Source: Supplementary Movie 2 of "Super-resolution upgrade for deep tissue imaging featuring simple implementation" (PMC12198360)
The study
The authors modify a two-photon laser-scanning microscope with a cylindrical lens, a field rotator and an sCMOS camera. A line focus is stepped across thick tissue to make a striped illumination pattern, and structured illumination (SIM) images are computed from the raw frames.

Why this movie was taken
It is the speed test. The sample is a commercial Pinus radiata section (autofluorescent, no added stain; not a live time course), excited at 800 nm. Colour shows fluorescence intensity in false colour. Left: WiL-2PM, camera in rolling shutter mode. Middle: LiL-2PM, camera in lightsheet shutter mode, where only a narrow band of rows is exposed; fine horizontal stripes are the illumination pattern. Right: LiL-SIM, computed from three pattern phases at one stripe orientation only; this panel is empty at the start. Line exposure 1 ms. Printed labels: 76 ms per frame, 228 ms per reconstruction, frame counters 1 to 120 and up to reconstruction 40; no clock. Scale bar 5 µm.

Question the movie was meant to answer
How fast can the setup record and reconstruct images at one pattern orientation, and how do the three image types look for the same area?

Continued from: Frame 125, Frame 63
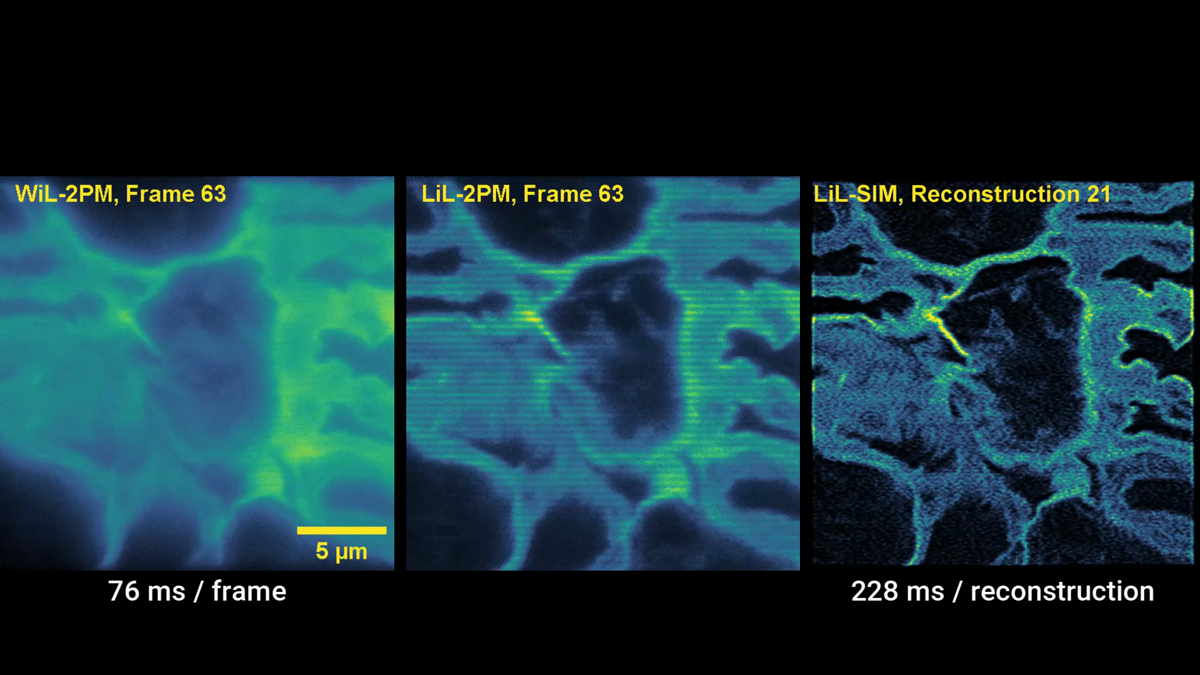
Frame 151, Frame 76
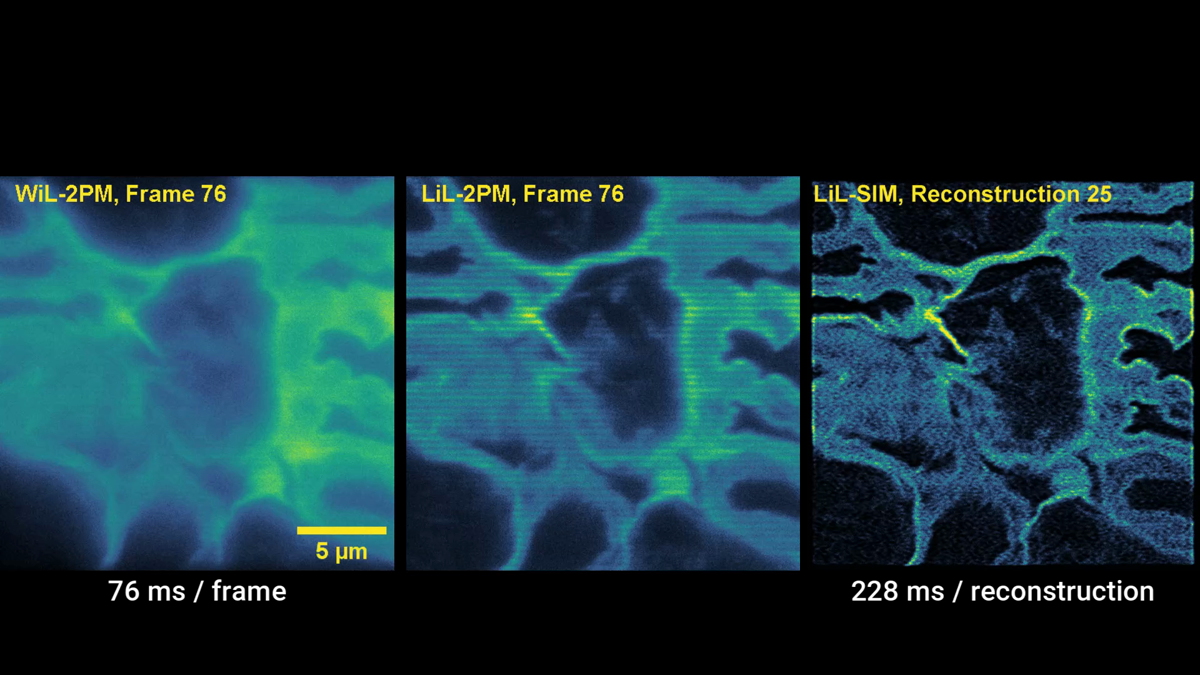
The pine tissue shows no movement over these 13 frames, about 1.0 s. Four more LiL-SIM reconstructions return the same rigid framework, and after about 5.8 s the brightest walls in LiL-2PM are about 5% dimmer than at the start, with the dark spaces still slowly brightening.

The shapes of the clefts beside the cavity's bright band now weigh against the pit idea. In other work, a pine tracheid's bordered pit cut through its middle shows a fairly symmetrical, lens-shaped chamber, often with a central torus. Here the upper cleft tapers to a point, the largest is lobed and the lower one is roughly triangular, and none contains an obvious torus. Tears, shrinkage splits or irregular spaces between cells therefore seem more likely, although an off-centre cut or a different pit type could also look irregular. In LiL-2PM the wall rim is clear around the largest cleft but weak around the other two, so a phenolic lining should not be assumed for all of them.

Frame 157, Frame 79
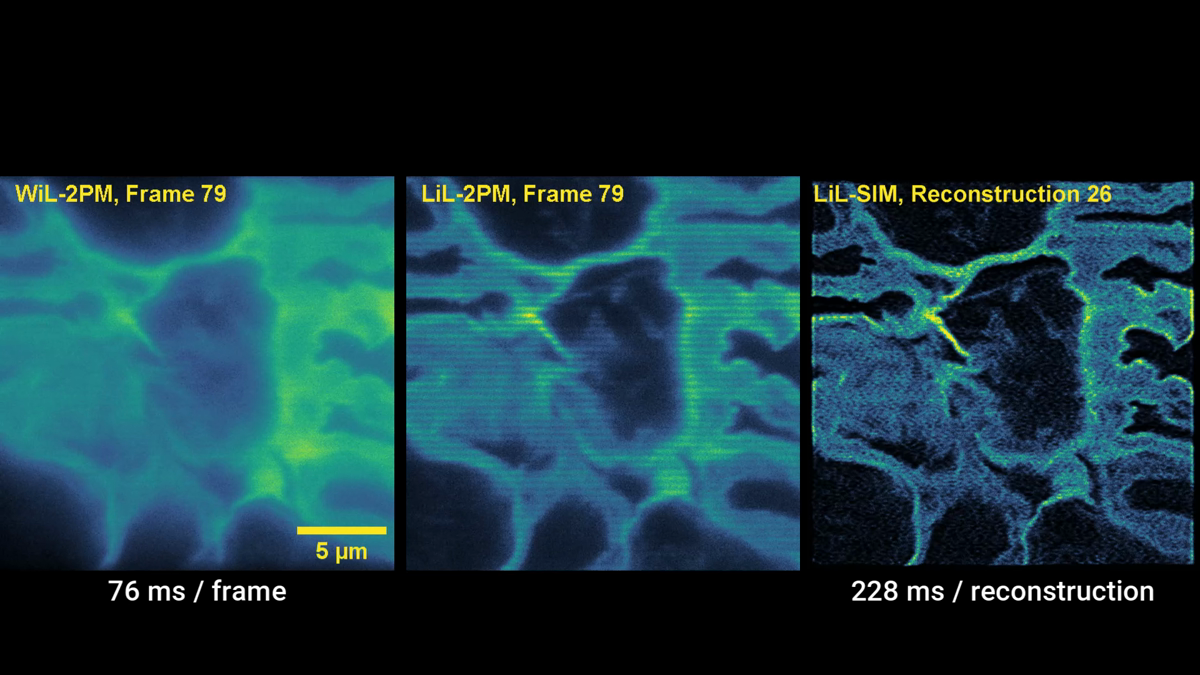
The pine tissue shows no movement or visible change over these three exposures, about 0.23 s. The 26th LiL-SIM reconstruction matches the last, as expected of a dead, rigid framework; any further dimming of its phenolic fluorescence is too small to see in so short a time.

The faint material inside the cavity does look more closely tied to the wall than a loose deposit would be. Its largest patch, roughly triangular, broadens toward the tip of the bright strand and merges there with the wall material in LiL-2PM. The illumination stripes cross this patch about as strongly, relative to its brightness, as they cross the cavity's bright rim, and far more strongly than the dark part of the cavity. Fine stripes stay sharp only near focus, so at least part of the patch lies in this plane and is not just haze from deeper tissue. An obliquely cut or torn flap of wall would explain both the connection and the weak signal, since a thin sheet holds little lignin. Dried residue stuck to the wall remains possible.

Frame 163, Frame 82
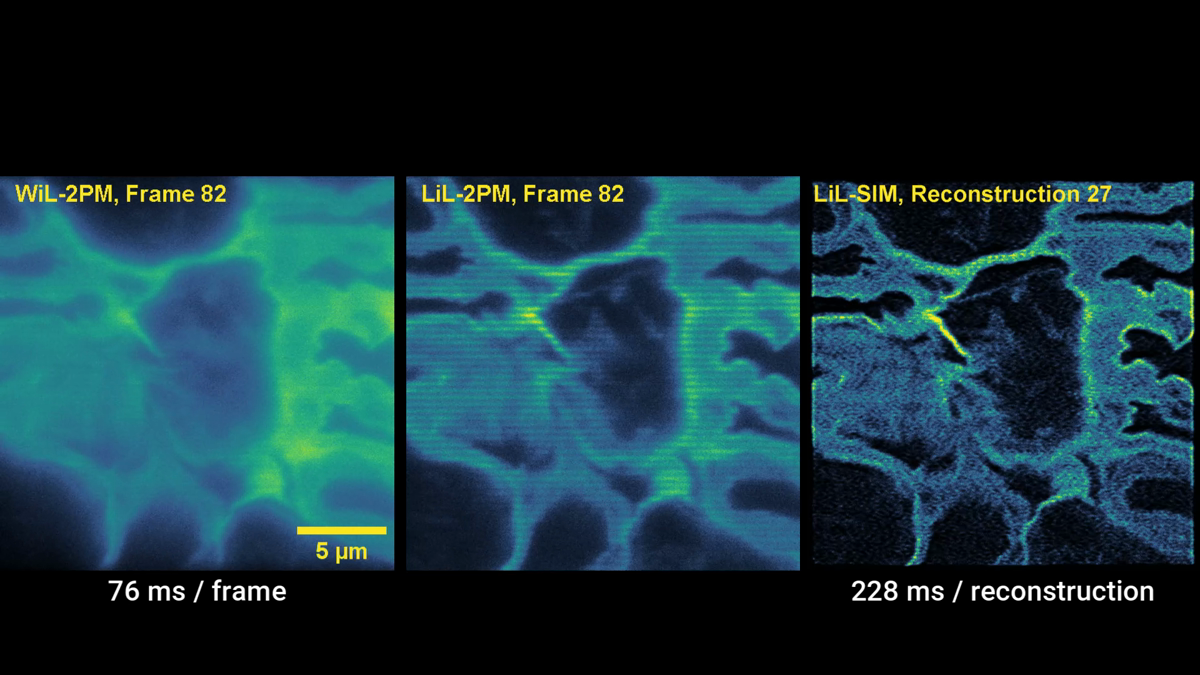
The pine tissue shows no movement or visible change over these three exposures, about 0.23 s. The 27th LiL-SIM reconstruction returns the same framework; after about 6.2 s the brightest walls in LiL-2PM are about 5% dimmer than at the start.

The steady wall between the central cavity and the rounded space above it offers a clue to the tissue. At its narrowest it is only about 0.6 to 0.7 µm thick in LiL-2PM, and much the same in LiL-SIM. An oblique cut makes a wall look thicker, not thinner, so this partition is probably truly thin. In the authors' depth stack of pine (Supplementary Movie 1), the walls between adjoining lumens are roughly 1.5 to 3 µm thick, so this may be a thin-walled cell boundary, a locally thinned wall or a remnant left after one layer tore away. The beading along it in this reconstruction is probably residual stripe pattern, not a row of tiny pits, because LiL-2PM shows no matching fixed spots.

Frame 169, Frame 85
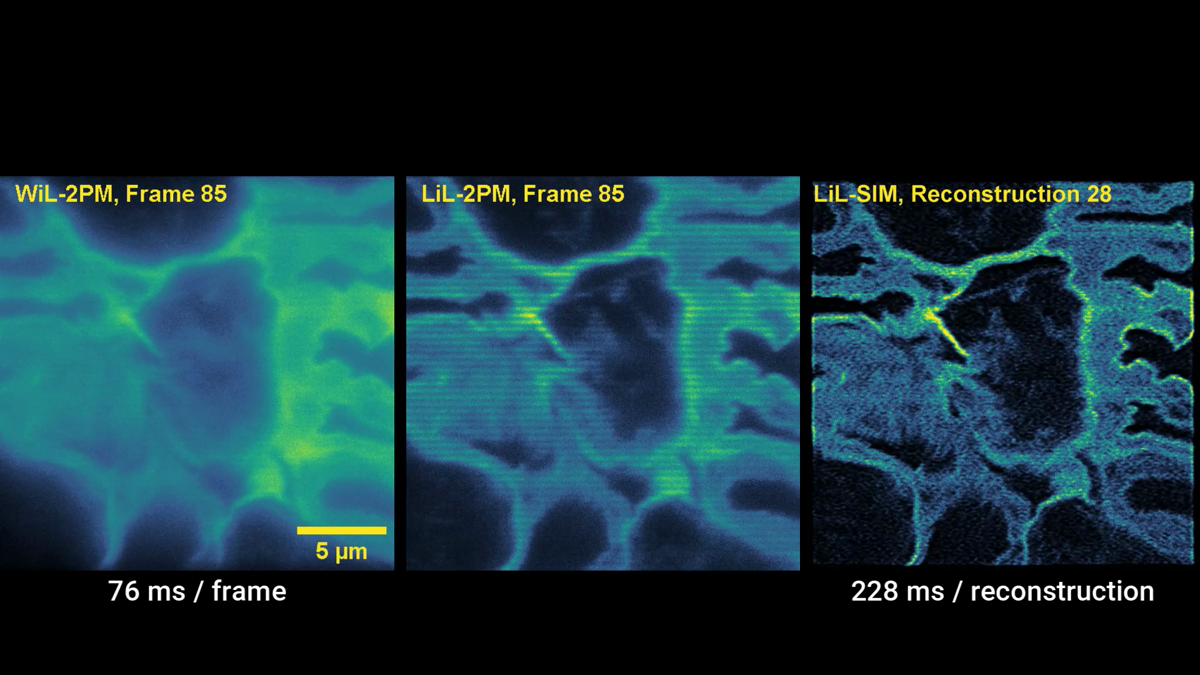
The pine tissue shows no movement or visible change over these three exposures, about 0.23 s, while the slow dimming of the brightest walls in LiL-2PM continues, to between 5 and 6% after about 6.5 s. The thin partition above the cavity looks smoother in the 28th LiL-SIM reconstruction than in the 27th. Its beading changed while the dead wall stayed put, which supports reading the beads as stripe residue or noise and not pits.

That partition contrasts with the wall beyond the curved gap beside the compact bright body. There, about 2 µm of fluorescent material encloses an elongated dark space roughly 2 µm across its short axis, in both LiL-2PM and LiL-SIM. Such thickness would fit a lignified secondary wall around a narrow lumen, perhaps in latewood or near a tapering cell end, with the gap at or near the cell's outer boundary. An oblique cut could also broaden the wall, so one plane cannot identify the cell type.

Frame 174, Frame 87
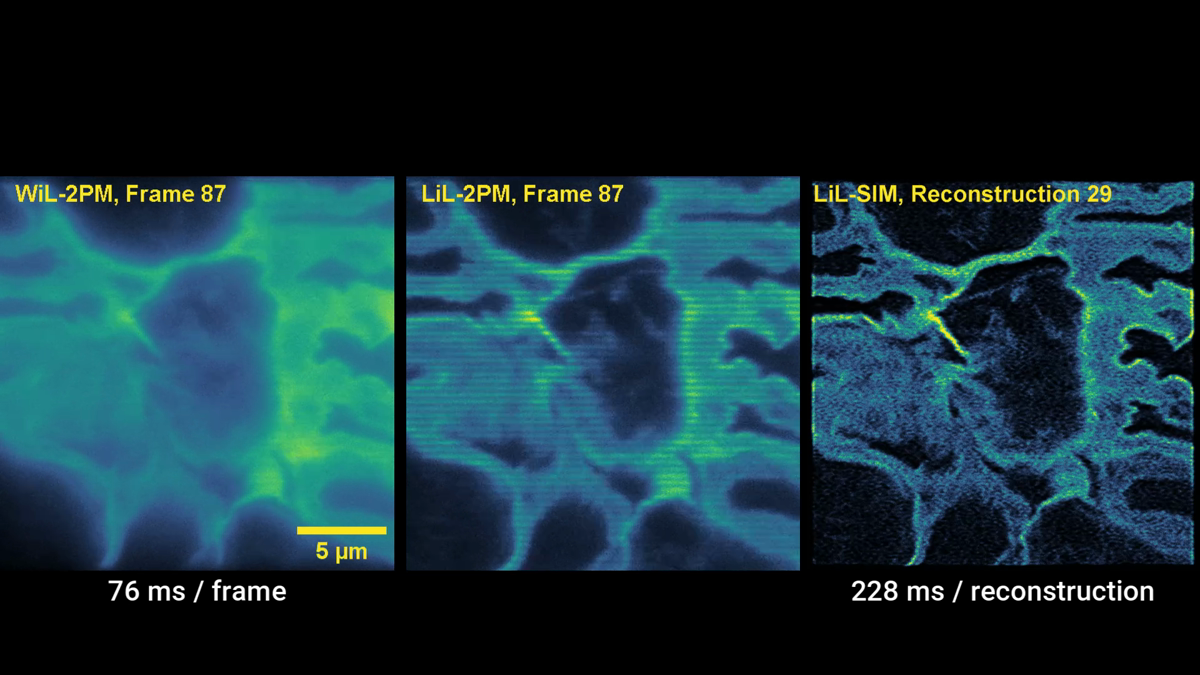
The pine tissue shows no movement or visible change over these two frames, about 0.15 s. The 29th LiL-SIM reconstruction returns the same dead, rigid framework. Brightness shifts along the strand and cavity rim follow the stripe position and are separate from the slow dimming of the brightest walls, which has reached about 5.5% in LiL-2PM.

The fixed walls do show that the narrow clefts on both sides of the central cavity run in roughly the same direction. WiL-2PM, which is almost free of stripes, shows this too, so neither the striped pattern nor the SIM processing imposes it. A shared direction would fit splits opened by common drying or cutting stress, or weakness along similarly oriented wall layers, and so modestly supports the frame 76 preference for splits over pits. Natural spaces between aligned cells could share a direction as well. So could the helical cavities known in the inner secondary wall of severe compression wood in radiata pine (PMC5015220), though clefts up to 2 to 3 µm wide may be too broad for those. The cutting direction is unknown, so this remains a guess.

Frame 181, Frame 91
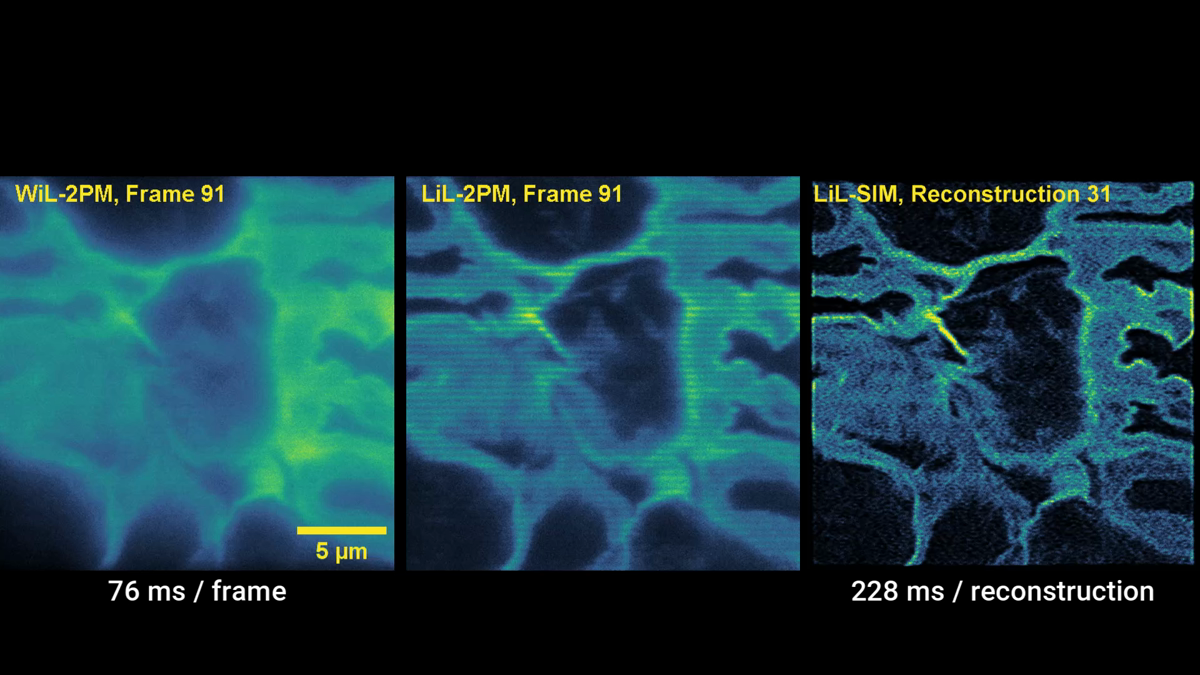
The pine tissue shows no movement or visible change over these four frames, about 0.3 s; since the start, the brightest walls in LiL-2PM have dimmed by about 6%. The bright strand looks stepped in the 30th LiL-SIM reconstruction but straighter in the 31st, while holding its place in LiL-2PM. The steps are therefore probably stripe residue, not breaks or layers in the wall.

The walls on the cleft-rich side of the cavity fluoresce more strongly than the broad wall area beside the strand, in both WiL-2PM and LiL-2PM. That could reflect more lignin, or more wall material within the focal depth, whereas the dimmer area might be wall cut obliquely or lying partly out of focus. Uneven excitation along the line focus could also brighten one side, so this contrast alone should not be taken as a difference in lignification between cells.

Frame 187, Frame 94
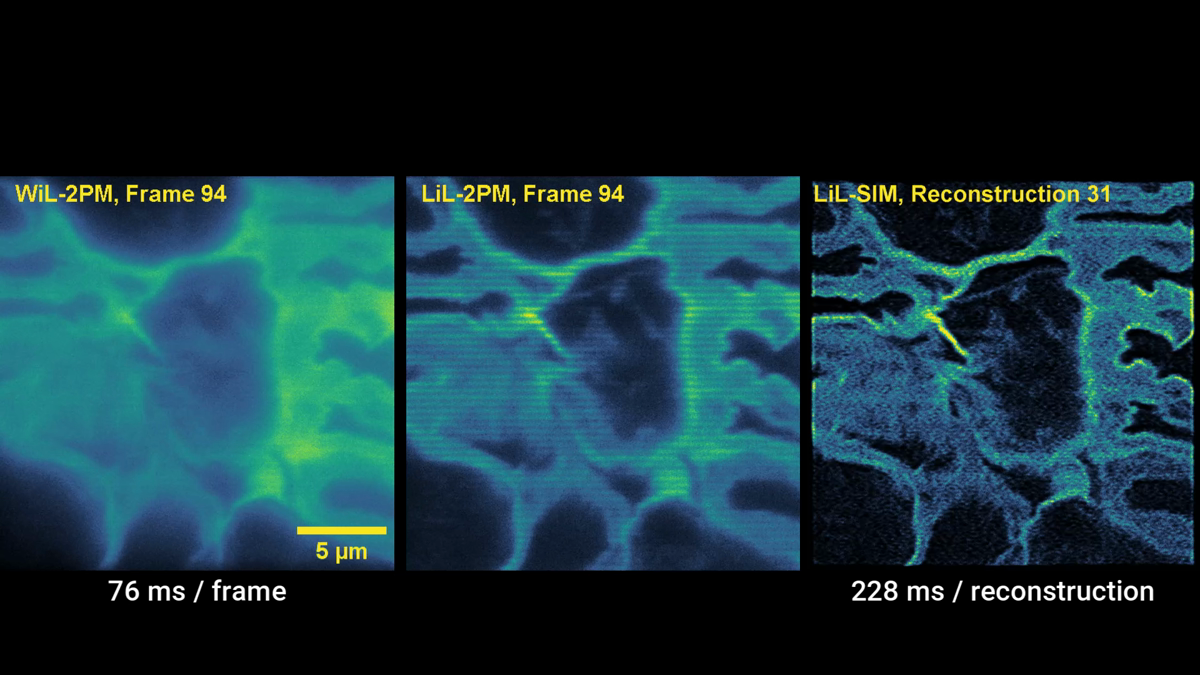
The pine tissue shows no movement or visible change over these three exposures, about 0.23 s, and the cumulative dimming of the brightest walls in LiL-2PM stays near 6% after about 7.1 s. The LiL-SIM counter stays at 31, so this interval adds no newly numbered reconstruction as independent evidence.

The fixed wall around the largest cleft is not equally solid. In LiL-2PM, a rounded patch between 1 and 2 µm across, just above the cleft's outer part, stays dimmer than the wall around it but brighter than the open cleft, whichever way the stripes fall. Wall material probably fills only part of the focal depth there, as it would if a branch of the cleft ran just above or below this plane. The cleft may therefore be a branching space in three dimensions, which a spreading split or an irregular natural space could produce. A patch of wall with less lignin would look similar, and only a depth series could separate these.

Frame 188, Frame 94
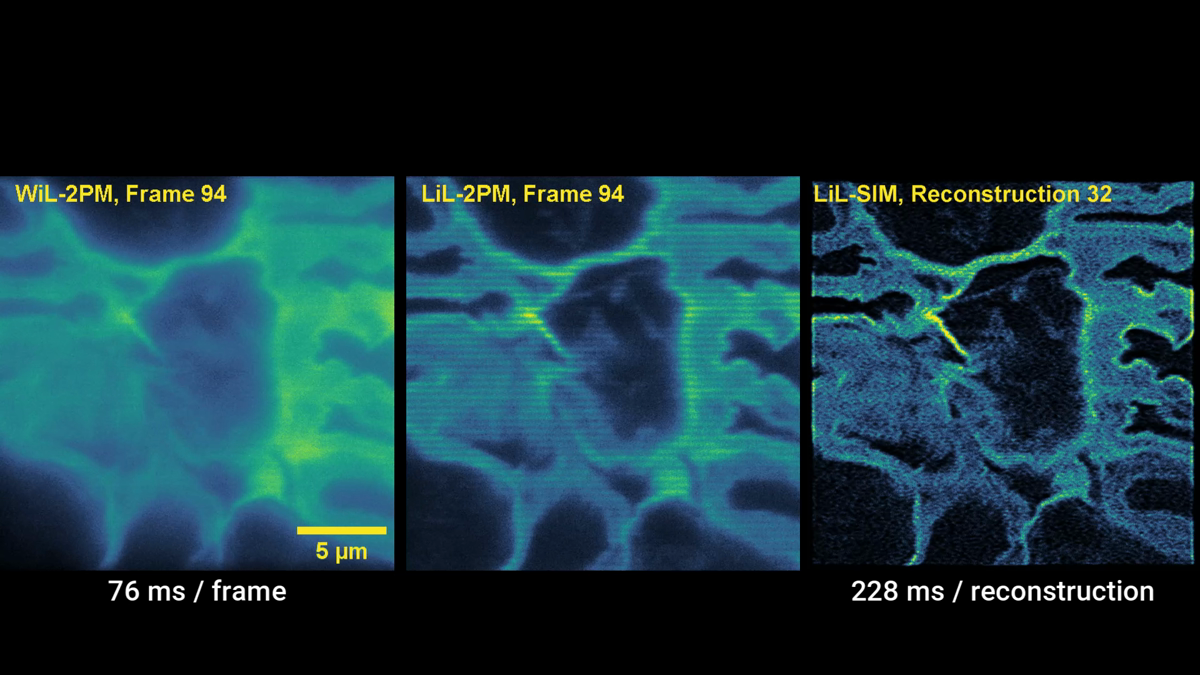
The pine tissue did nothing measurable here: the raw images are still frame 94, and only the LiL-SIM image has advanced, to reconstruction 32. This recomputed view returns the same walls, including the dimmer patch above the largest cleft, so that patch is repeatable, though its depth remains unknown.

Fine parallel lines now run along the wall band beneath the cavity, where reconstruction 31 showed only grain. Real layers of a dead secondary wall would not appear between reconstructions, so these are probably stripe residue and not cellulose lamellae.

Both reconstructions also draw a bright line where the walls beside the large clefts are simply cut off by the image border. No wall surface or phenolic lining need exist there, so the processing probably brightens abrupt boundaries by itself. The bright cleft rims in LiL-SIM are therefore weak evidence for lignin-rich linings; only the fainter LiL-2PM rim around the largest cleft still supports a partly real one.

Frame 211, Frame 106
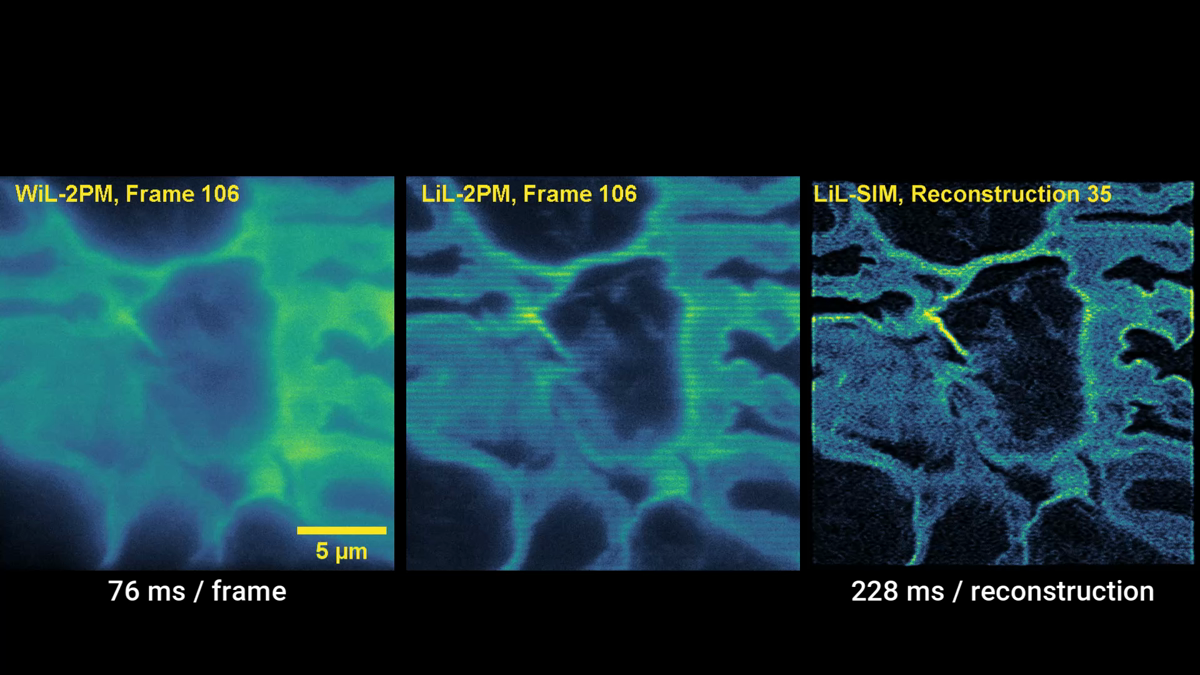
The pine tissue shows no movement over these 12 frames, about 0.9 s. Three more LiL-SIM reconstructions return the same dead, rigid framework; after about 8.1 s the brightest walls in LiL-2PM are about 6% dimmer and the dark spaces about 16% brighter than at the start. The fine lines along the wall band beneath the cavity are less distinct in reconstruction 35 than in 32, which fits stripe residue better than cellulose lamellae.

The wall on the inner side of the lower, roughly triangular cleft also has a faint, rounded dim patch, 1 to 2 µm across, in LiL-2PM. It stays in place at each stripe position, so it is probably real. Like the patch above the largest cleft, it could mean that the opening continues just above or below this plane, leaving less wall within the focal depth. That modestly supports clefts that extend or branch in depth, but locally weaker lignification would look similar, and neither patch shows whether the openings are splits or natural spaces.

